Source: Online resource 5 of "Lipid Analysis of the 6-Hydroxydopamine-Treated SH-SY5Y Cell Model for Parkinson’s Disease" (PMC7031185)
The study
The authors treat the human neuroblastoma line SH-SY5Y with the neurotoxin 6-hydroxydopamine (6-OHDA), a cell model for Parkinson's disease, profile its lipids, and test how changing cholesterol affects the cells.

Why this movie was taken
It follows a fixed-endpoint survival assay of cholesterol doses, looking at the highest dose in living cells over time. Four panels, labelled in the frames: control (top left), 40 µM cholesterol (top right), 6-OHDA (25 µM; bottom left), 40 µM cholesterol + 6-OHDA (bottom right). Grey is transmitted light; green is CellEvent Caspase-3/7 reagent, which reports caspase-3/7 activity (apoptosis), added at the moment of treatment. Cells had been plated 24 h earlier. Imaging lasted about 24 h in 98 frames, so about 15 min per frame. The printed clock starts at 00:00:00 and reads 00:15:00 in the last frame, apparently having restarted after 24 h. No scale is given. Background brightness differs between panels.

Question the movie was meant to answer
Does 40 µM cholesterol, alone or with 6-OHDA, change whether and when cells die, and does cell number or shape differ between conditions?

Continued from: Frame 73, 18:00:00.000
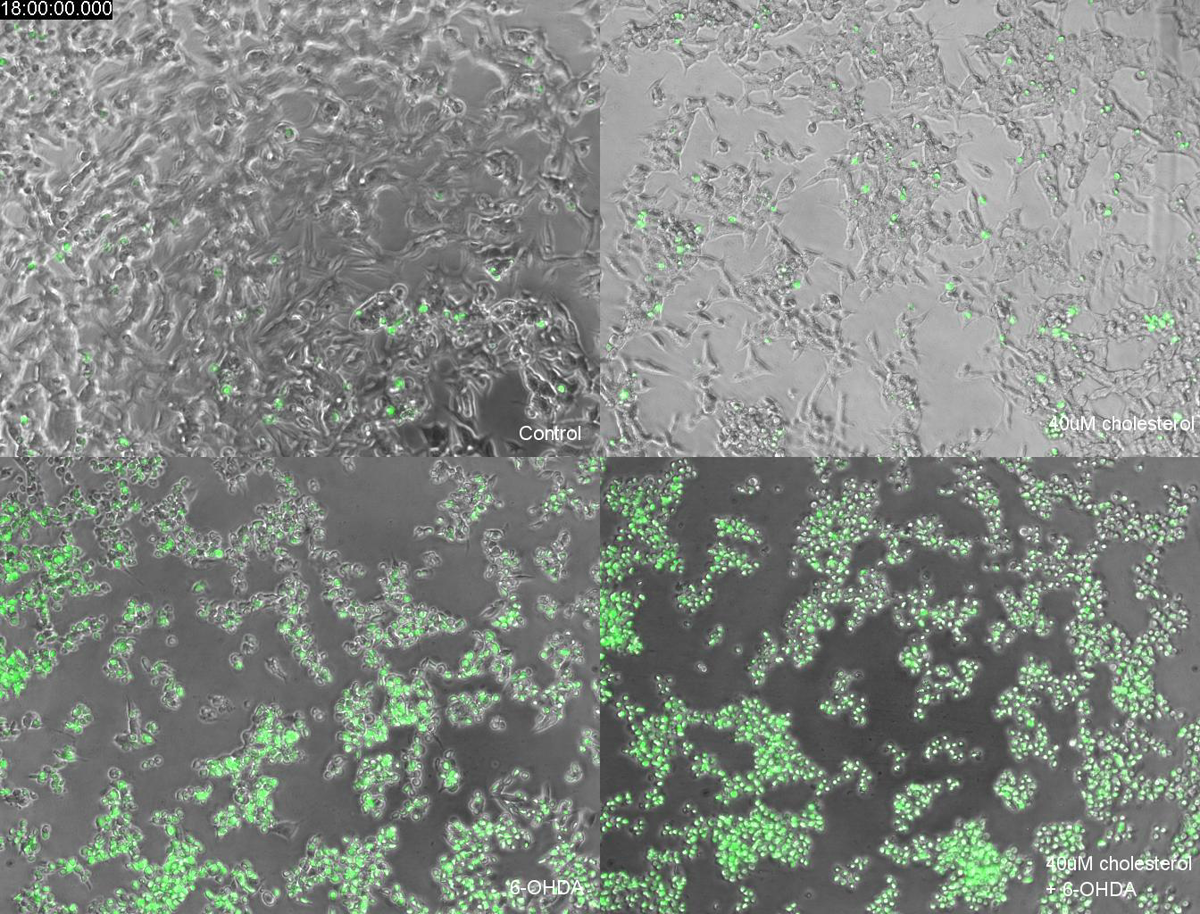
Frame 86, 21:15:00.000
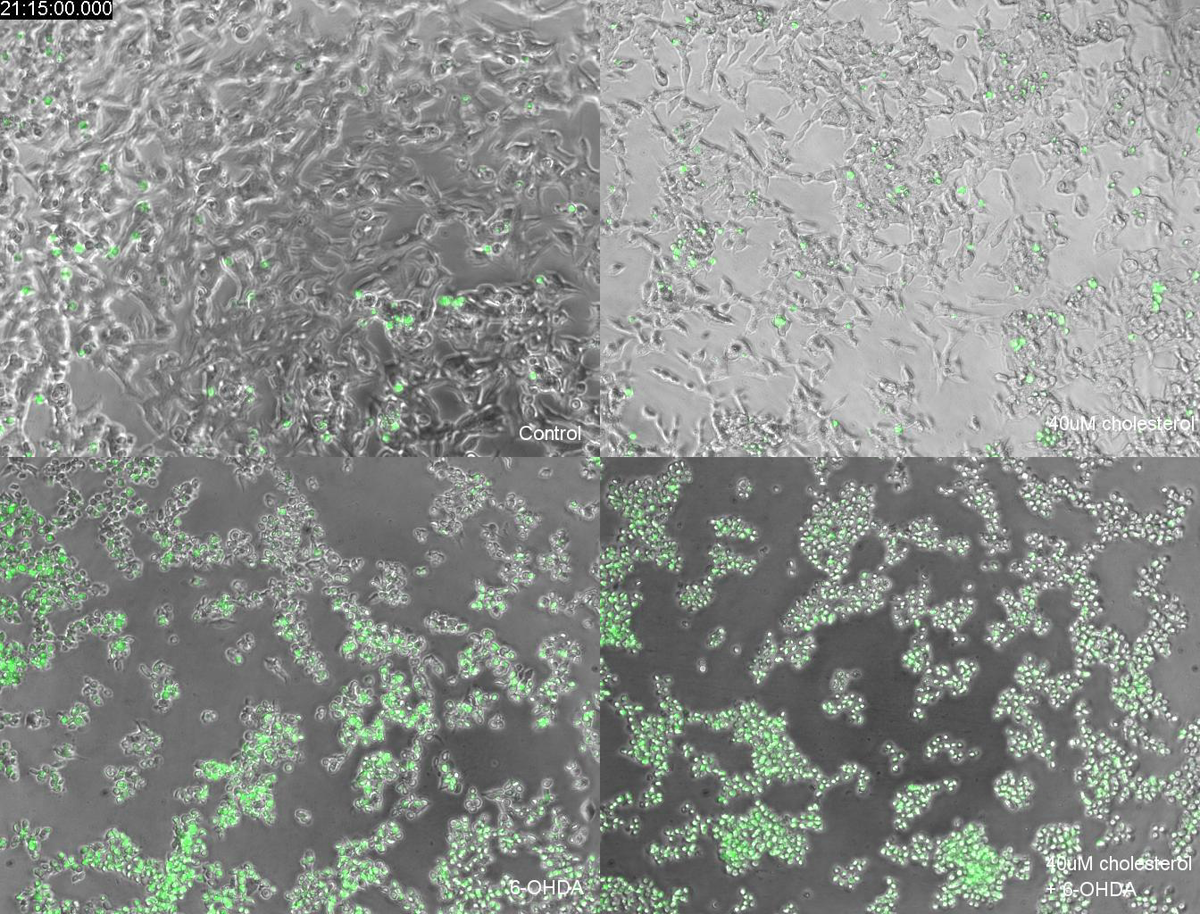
Control cells are closing their last large gap while the toxin-treated populations pass beyond caspase activation. Over about three hours, control cells extend slender bodies across the bare patch beside their dense island until only small openings remain, although other openings appear elsewhere. This is probably crawling, perhaps with some division. Cholesterol-only cells also stay elongated and motile, and one island tightens around a few positives without a general wave of apoptosis.

6-OHDA-only cells keep contracting: a branched strand separates into rounder clumps, and several pointed survivors lose their processes, so the toxin's effect is still progressing.

Caspase-3/7 signal, already falling in the combined population, now fades gradually in the toxin-only cells too, although most clumps stay in place. The two declines follow the two waves, the combined population leading by several hours, and positives remain vivid without toxin. This is probably partly biological: in culture, apoptotic cells that are not cleared progress to secondary necrosis with membrane damage (PMC5216131), so they could lose dye as they leak and their DNA degrades. Bleaching or contrast changes could contribute. Weak signal this late therefore does not mean survival, and counting bright nuclei now would underestimate cumulative death.

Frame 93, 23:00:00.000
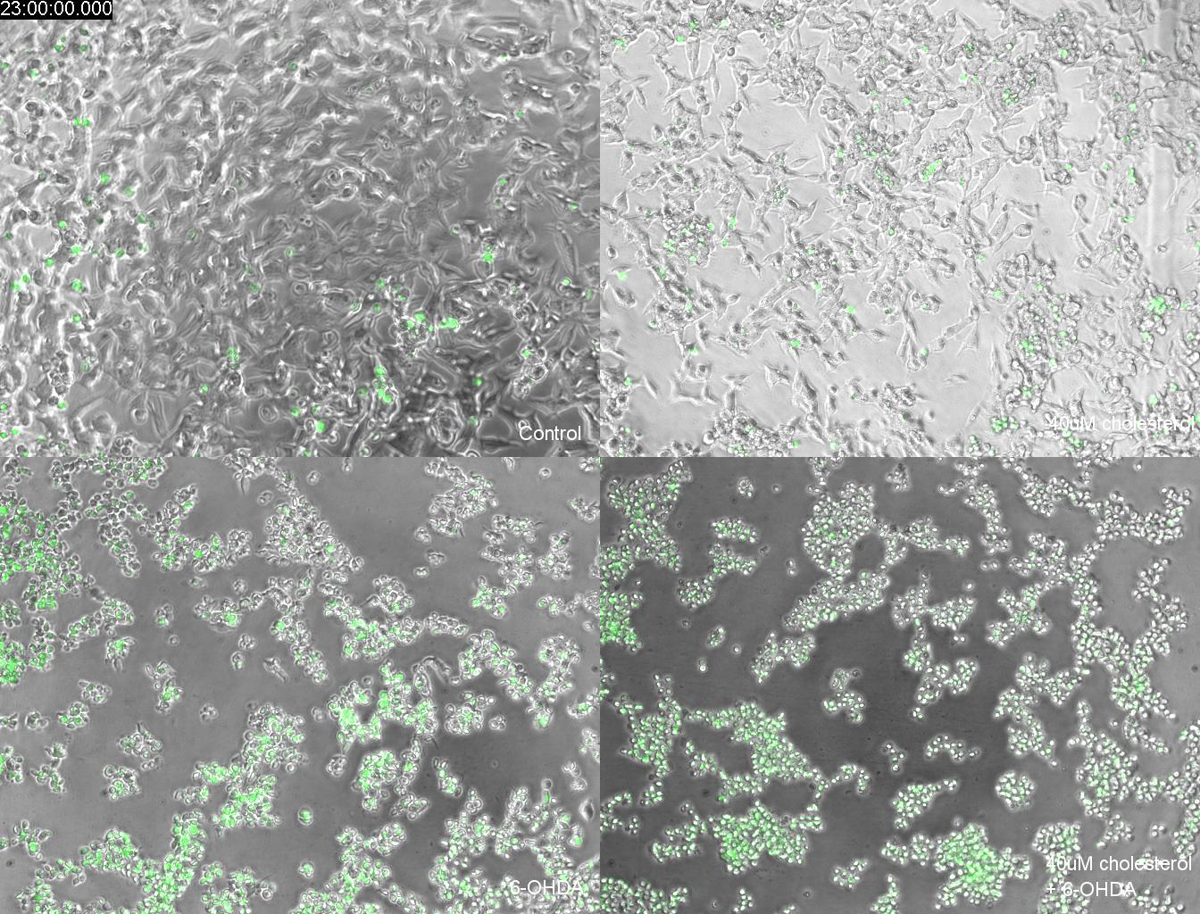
Control cells are still closing openings in their layer. Broad, flat bodies extend across a bare patch near one edge of the population until it is largely covered, while small openings form among neighbouring cells. This probably reflects actin-driven spreading balanced by cell–cell tension.

Cholesterol-only cells remain elongated and regroup around their gaps without a wave of apoptosis. Their caspase-3/7 signal is missing altogether at 21.75 h and back 15 minutes later while the cells themselves stay sharp, a detection lapse rather than loss. Afterwards about as many positives are present as before, many in small knots, so their present paling against a brighter background says little about death.

6-OHDA-only cells are not wholly static: a strand tightens into a narrow chain, a nearby clump opens around a gap, and a few pointed cells persist. Surviving cells pulling on dying neighbours could explain this, as could passive shrinkage.

Cholesterol plus 6-OHDA clumps stay anchored while their signal fades further against a nearly steady background. This fits dye loss from leaky dead cells, although bleaching remains possible, and gives no evidence of recovery.

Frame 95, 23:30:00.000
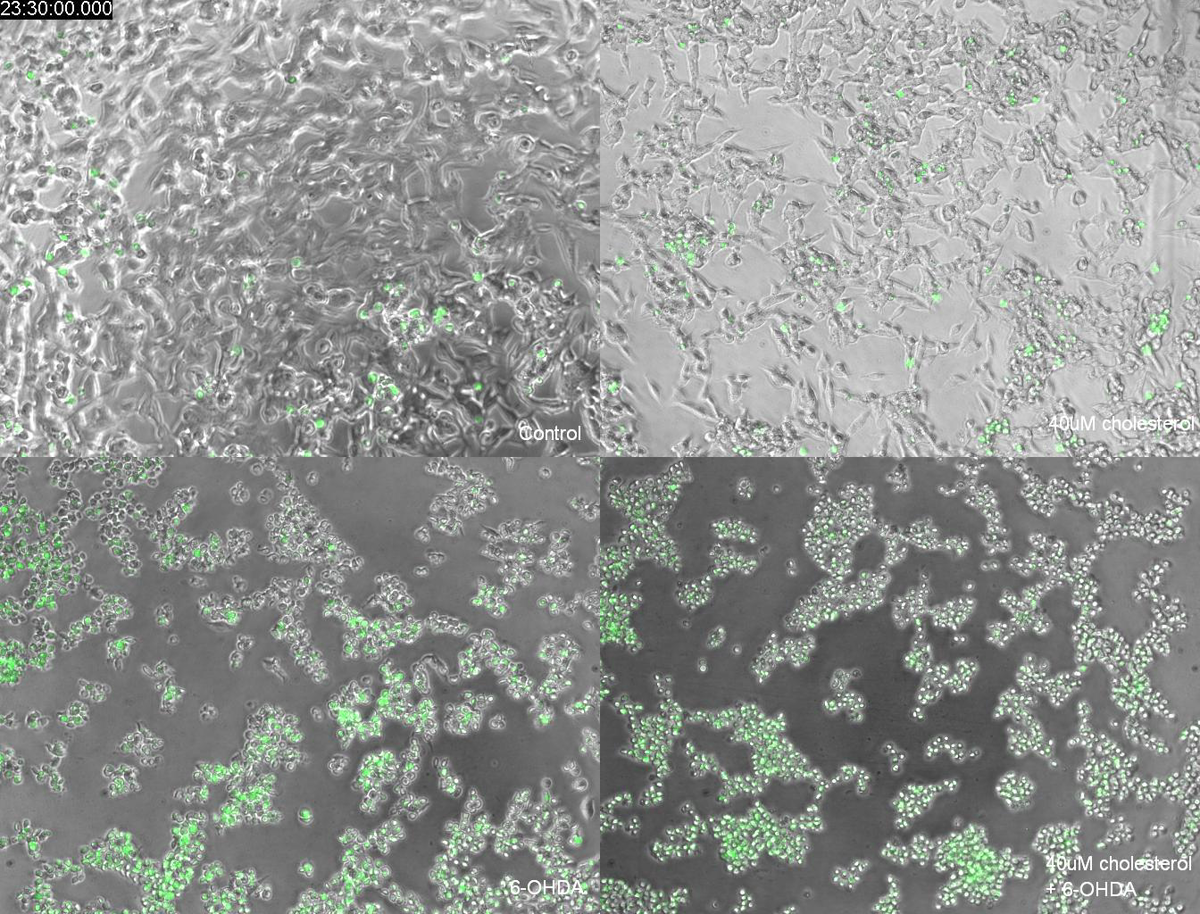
Cells without toxin are still rearranging, while most toxin-treated cells stay in anchored, rounded clumps. Control cells shift around their openings: some bodies draw into small knots as thin bare patches appear among neighbours, so closure remains uneven. Several caspase-3/7-positive groups near the dense island break into smaller spots, possibly as dying cells fragment or are pulled apart by living neighbours.

Cholesterol-only cells remain elongated around their gaps, but one tight group beside the edge strip brightens stepwise over the half hour, and another cluster also becomes more vivid. This may be local late apoptosis or gathering of positive cells. Focus could contribute, and there is no population-wide rise.

Among 6-OHDA-only cells, a pointed group seems to become rounder, probably another late loss of cytoskeletal support, while most clumps hold their outlines. Cholesterol plus 6-OHDA cells hardly change, which fits a largely dead population with little motility left.

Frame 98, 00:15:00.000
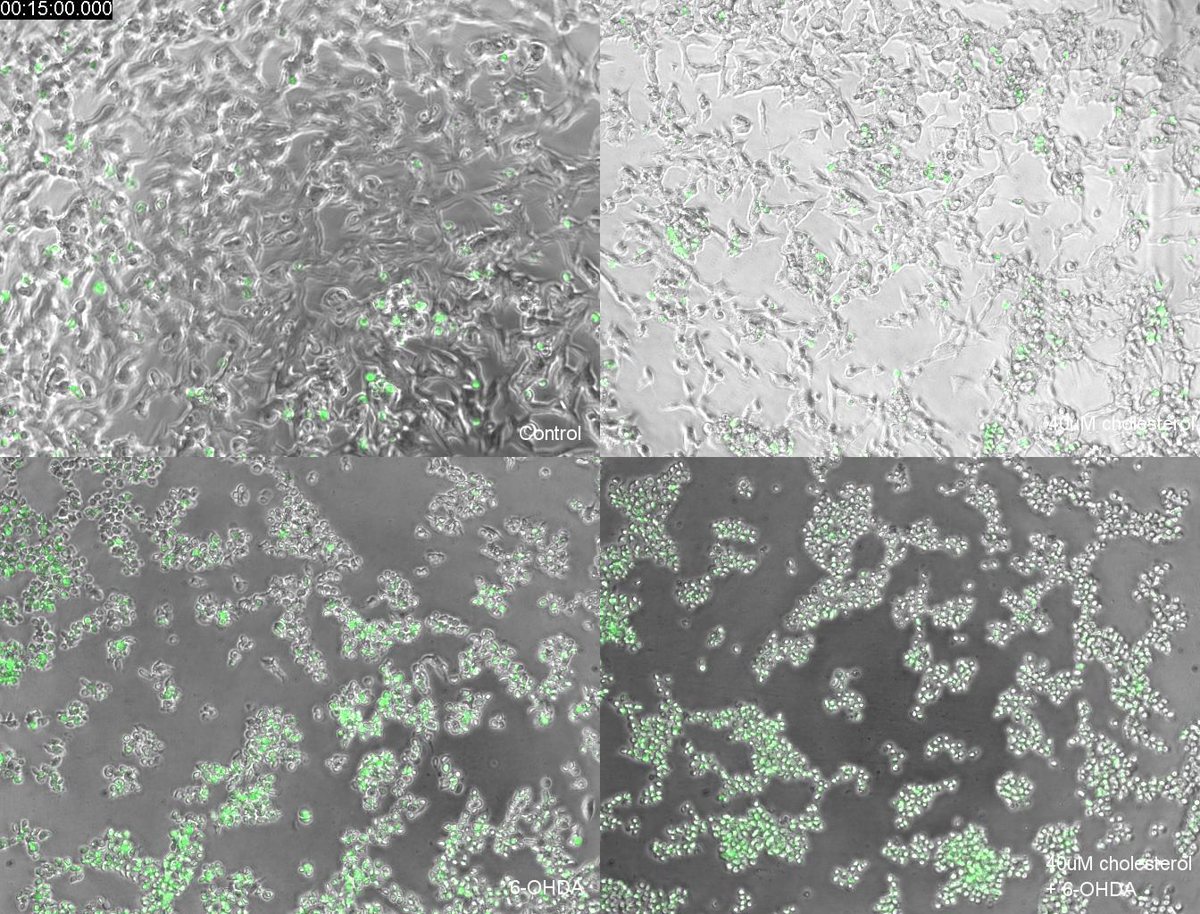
At 24.25 h (the clock has restarted), untreated cells are still remodelling their layer. Near the dense island, control cells hold a bare patch open as neighbouring bodies rearrange, while another opening farther up narrows. This is probably crawling balanced by cell–cell tension. Caspase-3/7-positive cells shift among them without a clear rise in this step.

Cholesterol-only cells remain elongated and regroup around their gaps. The tight positive group I read as possible late apoptosis is now paler and more broken up against a brighter background, so its brightening does not establish new deaths. Across the second day-half, though, positives have slowly accumulated in both toxin-free populations, to more than 100 detected spots with cholesterol and about 80 in control, some of them fragments; this stays far below either toxin wave.

Toxin-treated cells barely move. 6-OHDA-only clumps keep their outlines, with a few pointed cells between them, and cholesterol plus 6-OHDA clumps stay rounded and anchored without respreading.

In this movie, then, cholesterol alone leaves most cells adherent and motile, but with 6-OHDA it is associated with apoptosis about two to three hours earlier and more widespread, which argues against protection. One field per condition, with unequal starting density, cannot settle the mechanism.

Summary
SH-SY5Y cells without toxin balance actin-driven crawling against cell–cell adhesion. Control cells gather into islands by 5.5–7.75 h, then spread into a nearly continuous layer by 24.25 h. Cholesterol-only cells keep remodelling an open network. Neither has a wave of apoptosis, but positives accumulate slowly: from about 55 to more than 100 with cholesterol between 12 and 24 h, and from about 50 to 80 in control after 18 h.

6-OHDA probably damages mitochondria until they release cytochrome c and activate caspase-3/7; the movie shows only the late caspase step. With cholesterol plus 6-OHDA, positives begin rising near 4 h, multiply from 4.5 h, reach half their maximum near 7.5 h and peak at about 800 by 12–13.5 h, after most cells have withdrawn their processes and rounded up. 6-OHDA alone follows the same course later: positives rise from about 5 h, more than double by 7.75 h, nearly double again by 9 h, reach half-maximum at about 9.5 h and level off near 500 by about 15 h. Many of its cells are still spindle-shaped at 9 h. Signal then falls while the rounded clumps remain, from about 14 h in the combined population and about 18 h with toxin alone, probably through dye loss from leaky dead cells, with possible bleaching.

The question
The movie answers partly. Cholesterol alone does not trigger widespread apoptosis or rounding within 24.25 h, though its slow late rise in positives, partly shared by control, leaves mild toxicity open. Combined with 6-OHDA, it is associated with death about two to three hours earlier and more complete: at 7.75 h combined cells are largely rounded with many positives, while 6-OHDA-only cells are mostly spindle-shaped with a quarter as many. At 14.75 h and 18 h the toxin-only cells approach the same state but keep more negative rounded cells and some spread survivors. This argues against protection at 40 µM. A lowered mitochondrial threshold is plausible, since cholesterol loading depletes mitochondrial glutathione in SH-SY5Y cells (PMC9996936), but nothing here reports it.

Cell number remains unresolved, because starting densities differ (at 0 h 6-OHDA-only cells cover about 64% of their field, combined cells about 79%), clumps hide cells, and late fading makes final positives an undercount. One field per condition and no visible vehicle control prevent firm attribution to cholesterol.

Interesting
1. 6-OHDA-only cells disperse as long spindles, going from about 64% to 85% cover by 6 h, while control cells draw into islands and lose cover. Sublethal oxidation might loosen cell–cell adhesion or stimulate motility before collapse, or sparser cells may simply have more room to spread. The difference is clear, its cause uncertain. Density-matched replicates with tracking, cadherin imaging and catalase could test it.

2. Many toxin-treated cells round up before detectable caspase-3/7 signal, and some clumps become positive later. Cytoskeletal failure may precede executioner activation, or the reporter may lag. The order is fairly convincing for clumps, less so for single cells. A faster caspase FRET sensor with actin and ATP imaging, with and without a caspase inhibitor, could separate these.

3. Cholesterol-only cells start with about the same cover as control yet keep wider gaps at 24.25 h. Membrane loading might limit spreading or proliferation without killing many cells. My confidence is low, because fields, focus and contrast differ. Nuclear counts, EdU labelling, adhesion imaging and a matched vehicle would test it.

